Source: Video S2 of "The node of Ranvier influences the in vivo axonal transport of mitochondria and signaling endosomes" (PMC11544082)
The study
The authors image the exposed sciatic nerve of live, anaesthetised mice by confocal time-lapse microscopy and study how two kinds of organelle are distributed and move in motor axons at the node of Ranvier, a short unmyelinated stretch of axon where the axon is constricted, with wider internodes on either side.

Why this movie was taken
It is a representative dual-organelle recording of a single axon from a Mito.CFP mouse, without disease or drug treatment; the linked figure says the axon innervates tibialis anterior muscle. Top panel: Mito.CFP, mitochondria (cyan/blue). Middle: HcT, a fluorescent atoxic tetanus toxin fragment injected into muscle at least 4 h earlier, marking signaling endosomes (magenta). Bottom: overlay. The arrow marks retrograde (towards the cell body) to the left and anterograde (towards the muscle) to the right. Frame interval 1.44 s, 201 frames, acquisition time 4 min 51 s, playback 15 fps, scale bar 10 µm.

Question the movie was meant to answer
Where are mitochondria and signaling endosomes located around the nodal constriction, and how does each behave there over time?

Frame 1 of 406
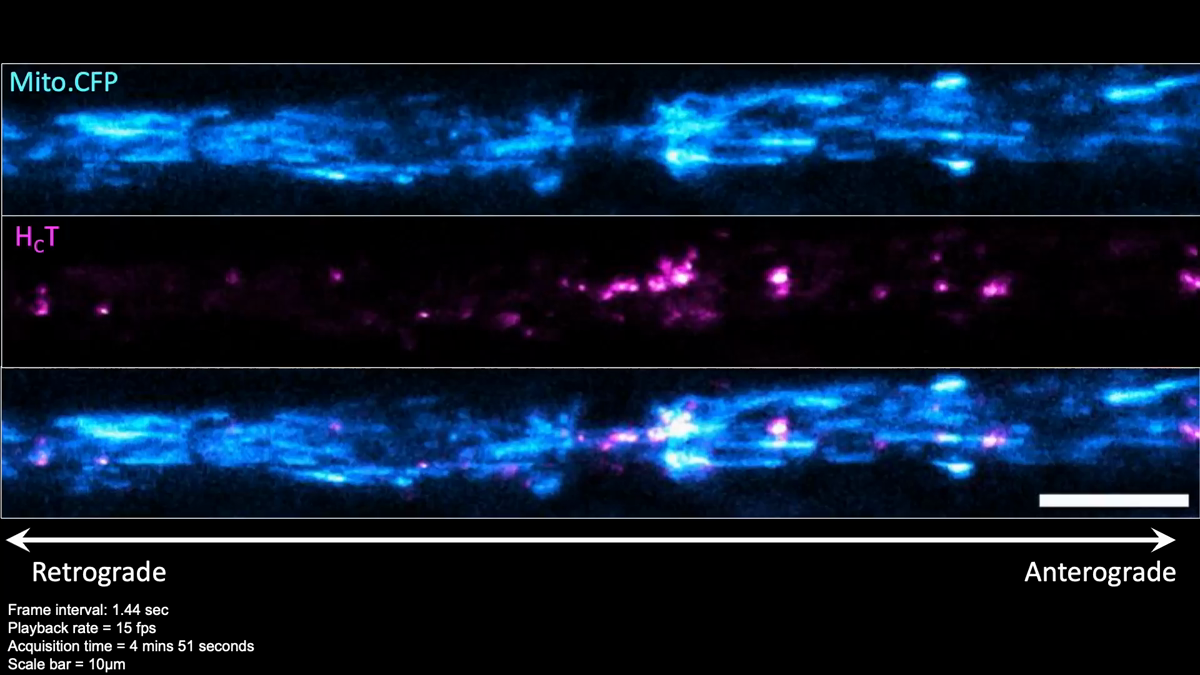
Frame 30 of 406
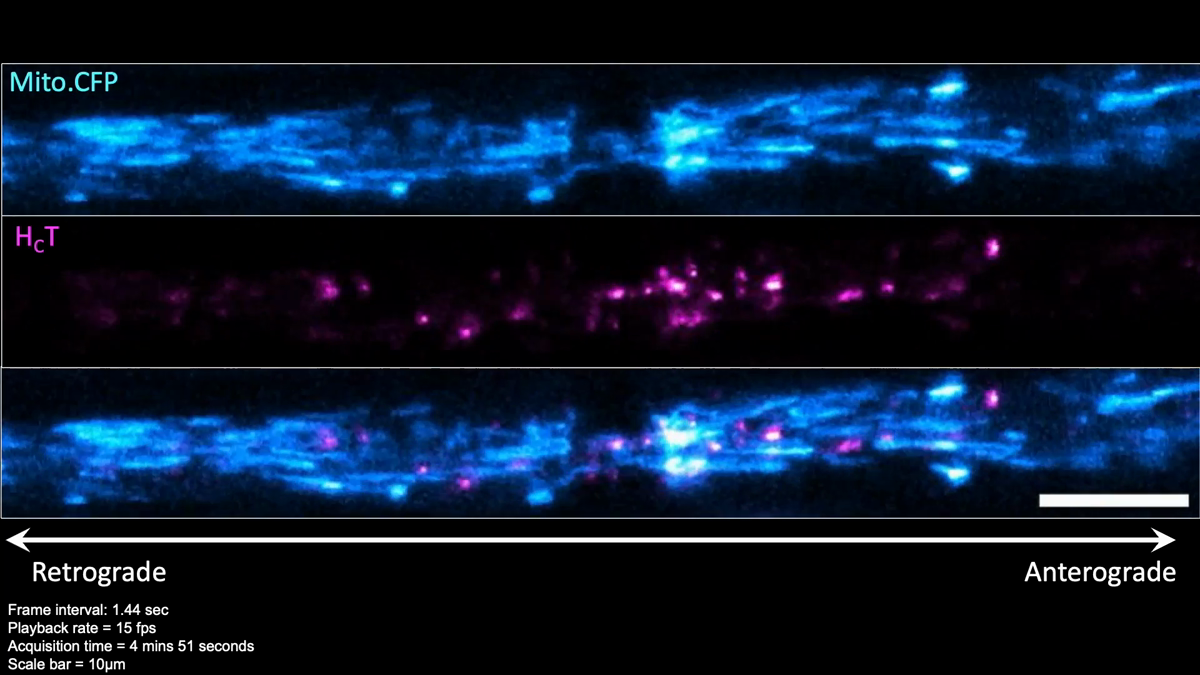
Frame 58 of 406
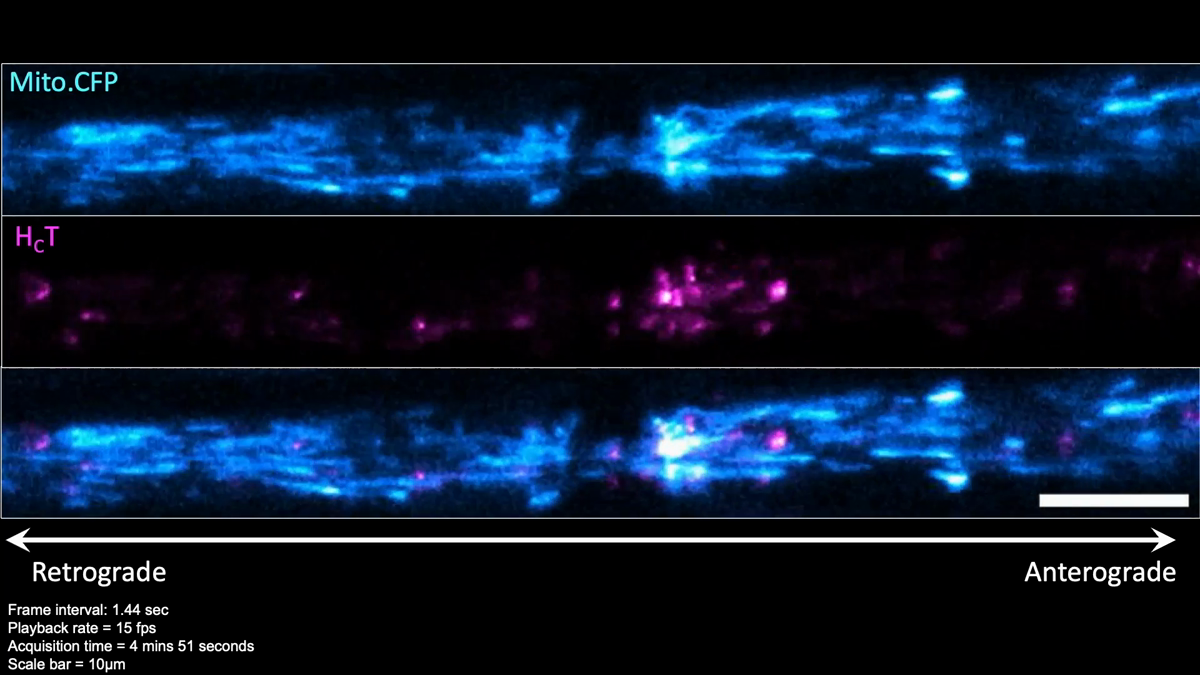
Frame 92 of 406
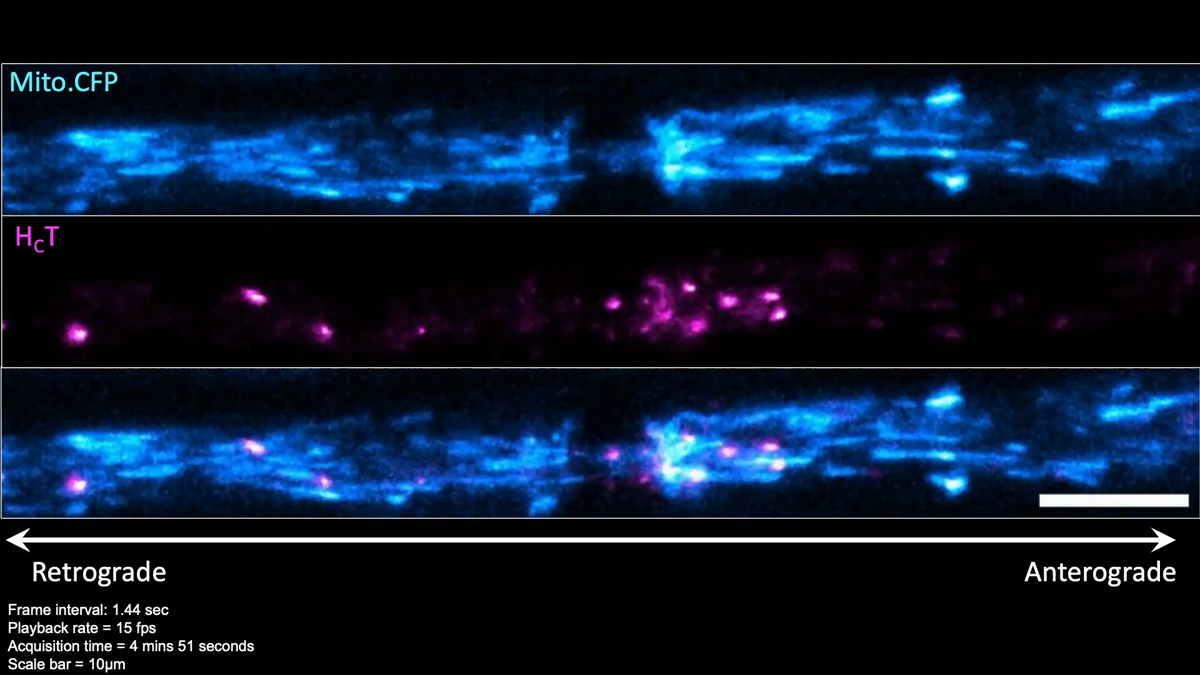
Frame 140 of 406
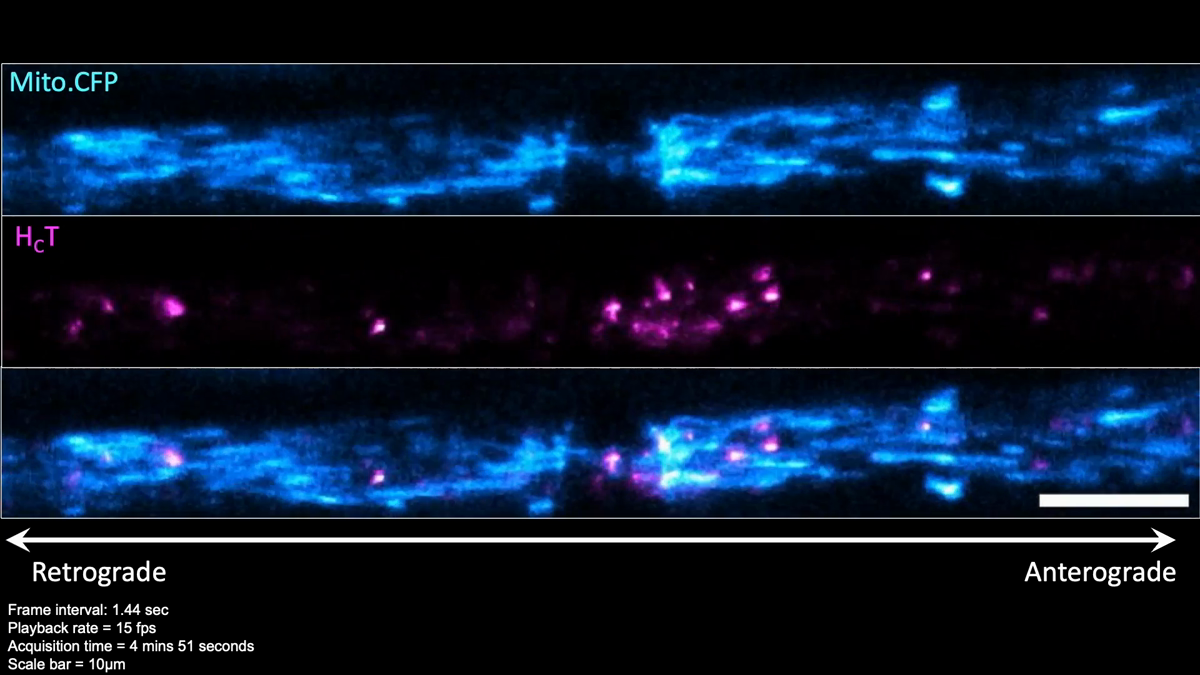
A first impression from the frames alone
Two endosome stopping places keep a fixed spacing for minutes while traffic changes around them. Seen: the outer place (about 9 µm) holds HcT signal in essentially every sampled frame. The inner place (about 6 µm) is filled steadily from about frame 104-116 onward. Their separation stays near 2.2-2.3 µm, although signal at each brightens, dims, splits and is joined by arrivals. Both shift together by under 1 µm, as do nearby mitochondria, so this is drift of the whole axon. Inference: the sites may belong to the axon (microtubule ends, a paranodal or juxtaparanodal boundary, a tether) rather than to individual endosomes. A congested crowd would be expected to move its stopping points. Two permanently stalled endosomes joined by passing ones remain possible.

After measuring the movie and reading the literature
Two parked endosomes; fixed stopping places remain unproven
Two bright transport packages sit still beside a nerve-fibre constriction for minutes while others pass, and because only one brief earlier visit to either exact spot was seen, the film cannot show that the places rather than the packages are special.

Retrograde signalling endosomes pile up on the muscle side of the node. The first reader noticed two bright puncta behind the pile that hold position for minutes, and suggested that the places, not the endosomes, are fixed.

The test that this idea needs is repeated re-use of an emptied place. Bleaching cannot be done on a file, and tracking gives one clear case at the inner place and none at the outer. The idea is therefore neither shown nor excluded.

The observation is sound. After registering to mitochondria, the outer punctum is found in 201 of 202 frames and the inner in 167, all its misses being in the first 44 frames; control points score 10-16. Separation is 2.43 ± 0.20 µm over 146 frames. Duplicated frames, the looped ending and drift do not explain it.

The inner resident was followed into place: it backed away from the node from 47.0 to 50.7 µm between about 48 and 75 s, then stayed (one event, one missed frame). Its constant distance from another parked object is then expected, and there are at least eight other immobile puncta in this zone. Short pauses rise broadly towards the node without a peak at either place. Parked puncta occur in all three other HcT time-lapses, including far from nodes.

Three findings go the other way. A dimmer endosome stopped for five frames (19-24 s) within 0.14 µm of where the resident later parked, and left; about 10% of random points in the zone would score as well. The outer object cannot be followed securely at 27-49 s, when arrivals merge with it and bright material leaves, and its track breaks again at frame 150; saturation hides swaps. One other axon of three, mmc7, has a persistent group about 9 µm beyond its cluster.

The paper reports more immobile endosomes distally, uses this axon to show it, plots pausing by position, and shows turning endosomes (Figs 1-5, S3). It does not describe these individual tracks. The nearest test elsewhere, in worm axons, required at least ten traversals and five pauses per site and set aside places holding permanently stalled vesicles.

Verdict: two stalled endosomes or small clumps in a known accumulation zone, about 70%; fixed docking places about 20%. Seen: parking, one backing-in, one earlier visit. Untested: organelle identity throughout, and any mechanism. The claim covers two puncta in one axon.

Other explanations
1. Fixed axonal docking sites that hold successive endosomes (microtubule ends, tether, juxtaparanodal edge): about 20%. For: one earlier 5-frame stop within 0.14 µm of the later inner resident; the outer position returns to within about 0.1-0.4 µm after arrivals merge and leave; a persistent group at a similar distance in mmc7. Against: one event, about 10% expected by chance (and a uniform null ignores traffic lanes, so chance may be higher); no pause peak at either place.
2. A parked endosome obstructs others, so newcomers pause beside it: about 7% as the main cause. For: lingering at 29-37 s. Against: cannot explain the visitor at the then-empty inner place; many pass.
3. Static debris or autofluorescence: about 2%. Against: the inner object moved in; both are as bright as moving HcT.
4. Drift, frame duplication or registration artefact: under 1% (a check controls).

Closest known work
PMC11544082 (source, opened): nearest. Same axon; immobile endosomes accumulate distal to the node, pausing by position. Left as new: only the tracks of two individual parked puncta, one backing-in event and one earlier brief visit to its position.
PMC7873188 (opened in passages): C. elegans synaptic vesicle precursors pause at repeat positions taken as microtubule ends, requiring at least 10 traversals and 5 pauses per site; it sets aside places with vesicles stalled all through, since the stalled vesicle may cause the pause. Different cargo and organism; this movie reaches 1 clear independent pause.
PMC4666412 (opened in passages): signalling-endosome transport method in vivo; nothing on nodes found there.
PMC9718525 (abstract only): organelle trafficking in mouse cortex axons in vivo.
PMC6333918 (abstract only): late endosomes often pause on mitochondria in axons.

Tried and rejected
My first draft said neither place was seen to empty and refill and that the inner place was not held before its resident came. Tracking all peaks found the 19-24 s visitor, so both statements were withdrawn and the verdict changed from 'not supported' to 'cannot tell'. Brightness steps as evidence of exchange: rejected, display saturated. Mobile-spot density: smooth except a small step at 53 µm (10.5 against 8.7 at 52 and 5.3 at 54) that could be halo of the bright punctum. Short-term recurrence is 0.17-0.26 over 46-54 µm against 0.05-0.14 beyond, except 0.20 in the last bin. The pause finder recovers an obvious control pause at 73 µm (23 frames). Wide-window tracking of the inner place was too noisy early. The first mmc7 crop was wrong and redone.

